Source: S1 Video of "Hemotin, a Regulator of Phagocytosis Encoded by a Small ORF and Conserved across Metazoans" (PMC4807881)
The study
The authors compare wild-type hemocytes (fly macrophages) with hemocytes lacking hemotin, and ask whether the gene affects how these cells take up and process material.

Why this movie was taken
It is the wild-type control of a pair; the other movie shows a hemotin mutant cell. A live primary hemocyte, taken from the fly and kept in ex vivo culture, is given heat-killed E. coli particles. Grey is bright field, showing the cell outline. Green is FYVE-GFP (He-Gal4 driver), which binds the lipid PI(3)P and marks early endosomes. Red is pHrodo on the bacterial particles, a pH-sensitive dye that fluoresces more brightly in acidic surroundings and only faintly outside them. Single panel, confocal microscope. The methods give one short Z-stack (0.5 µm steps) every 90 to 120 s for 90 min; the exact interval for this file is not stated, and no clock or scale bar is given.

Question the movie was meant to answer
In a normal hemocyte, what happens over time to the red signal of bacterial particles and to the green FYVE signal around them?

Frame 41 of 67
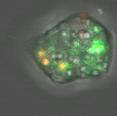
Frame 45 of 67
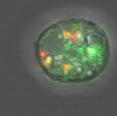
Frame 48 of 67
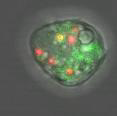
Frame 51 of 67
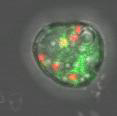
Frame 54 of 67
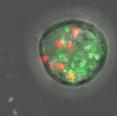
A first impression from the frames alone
Phagosomes from one uptake site clear PI(3)P at different times, so entry time alone may not set the clock. Seen: one faint pHrodo clump at the cell edge (frames 38-42) becomes a bright double-labelled patch by frame 44. By frames 46-48 it resolves into at least two bodies, with a third nearer the margin. One body is already pHrodo-dominated at frame 48. Its neighbour carries its strongest FYVE-GFP at frames 48-51 and becomes pHrodo-dominated only around frame 53. Inference: if these bodies entered together, the PI(3)P clock is set on each phagosome, for example by cargo size, particle number or phosphatase recruitment, and not by time since uptake or by a cell-wide signal. The notes describe asynchrony across the cell, but this shared entry site is a tighter natural control. Caveat: the bodies cannot be followed individually before frame 46, so they may have entered a few frames apart.

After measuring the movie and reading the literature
Neighbouring swallowed bacteria lose a lipid tag separately
In one fly immune cell, two bacterial bodies from the same entry spot lost their early-compartment tag about six frames (roughly 9-12 minutes) apart, but it cannot be shown that they were sealed in together, and differences of this kind within one cell are already known.

A macrophage coats a newly swallowed particle with the lipid PI(3)P and removes it as the compartment acidifies. The first reader saw bodies from one entry spot lose this lipid at different times and suggested that each compartment keeps its own clock. The test that would decide this, timing from membrane closure in a Z-stack, cannot be run on this file.

The observation itself holds, for one group of three bodies in one cell. A faint red clump sits at the cell edge from frame 37 and brightens in frames 43-46. Two bodies can be followed from frame 45 and a marginal third from frame 47. The right body loses FYVE between frames 46 and 47, the left between 52 and 53. Over frames 47-52 they average 24.3 and 92.5 green units with similar red. Over 27 choices of disk, measure and threshold the left body is always later, by 6-8 frames. Shifting its track around the cell gives the same green in 1.5% of positions, on itself or in the endosome mass.

The inference is weaker. The clump already has two red maxima at frame 39, 18 pixels apart at frame 41, one at the margin, so entry may have been staggered by several frames. One detail favours individual timing: the marginal body appears last but clears 2-6 frames before the left one. Yet it may simply have been out of plane earlier. Fig 3A supports that worry, since panels matching this movie lack some of these bodies. Green also returns on another phagosome and on the right body itself, so signal loss is not always final. Overlapping endosomes could explain this, and so could a second PI(3)P wave like that known in worms.

The source paper follows another particle in this cell and gives FYVE dwell as 19.87 +/- 2.1 min, n = 11. That implies an SD near 7 min. A gap of 9-12 min or more would then occur in 22-36% of unrelated pairs, so this one pair is not unusual. Size has no support: integrated red is similar. The mutant movie has no comparable group (0 of 1).

PMC9512794 already states that phagosomes mature autonomously at distinct rates within one cell. What remains is one example with another marker in fly cells. The separate loss is seen; simultaneous entry, cause and mechanism are untested.

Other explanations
1. Staggered closure accounts for the whole lag. About 25%. For: two-part clump over frames 39-43. Against: A was already red when B was (frame 45); C order, with the caveat above.
2. A's green comes from an overlying or fused endosome, or focal plane. About 20% as a contributor (can coexist with the others). For: A jumps 75 to 116 in one frame; green returns on D and on B; the Fig 3A panel matching frame 48 lacks A, B and C and the 44 min panel lacks A but keeps C, so these bodies are not all in the plotted slice. Against: green moves with A for six frames and is reproduced elsewhere only in the endosome mass. A Z-stack test cannot be run.
3. Display, bleed-through or compression. Under 5%. Similar red, six frames, stable over 27 settings.
4. A clock set on each phagosome by size, load or phosphatase. About 10%; no measurement here tests it and red content shows no difference.

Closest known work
Nearest: PMC9512794 (opened). It states that each phagosome matures autonomously with distinct kinetic rates even when formed by the same receptor in the same cell, measures that spread, and links the rate to motility. Same: per-phagosome timing within a cell. Differs: acidification and lysosome fusion of engineered particles, not PI(3)P loss, fly cells or one entry site. What is left as new is only the example: one sibling group, PI(3)P, fly hemocyte.
PMC4004979 (opened): single-phagosome 2xFYVE imaging; calls phagosomal interactions asynchronous. No sibling comparison in the passages read.
PMC3260314 (opened): two PI(3)P waves on C. elegans phagosomes, the first 10-15 min, a weaker return about 10 min later. Same lipid and timescale; bears on the returning green. Apoptotic-cell cargo.
PMC9302974 (opened): treats phagosome acidification as stochastic; other marker and microbe.
PMC3972680 (opened): fly hemocyte phagosomes with Rab7/Lamp1, counted per cell; no sibling timing in the passages read.
PMC2699028 (opened): separates internalisation from acidification for beads in epithelial cells.
PMC3143135 (opened): no match for the words searched.

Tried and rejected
Brightness or saturation as the cause (similar red, little saturation). Chance overlap with green. Threshold choice (A-B firm, C-B not firm, D undefined in 9 of 27). Repeated frames. Cargo size from integrated red (no difference seen). Mutant movie as a sibling test (no group). Following A and B before frame 45 (not resolvable).

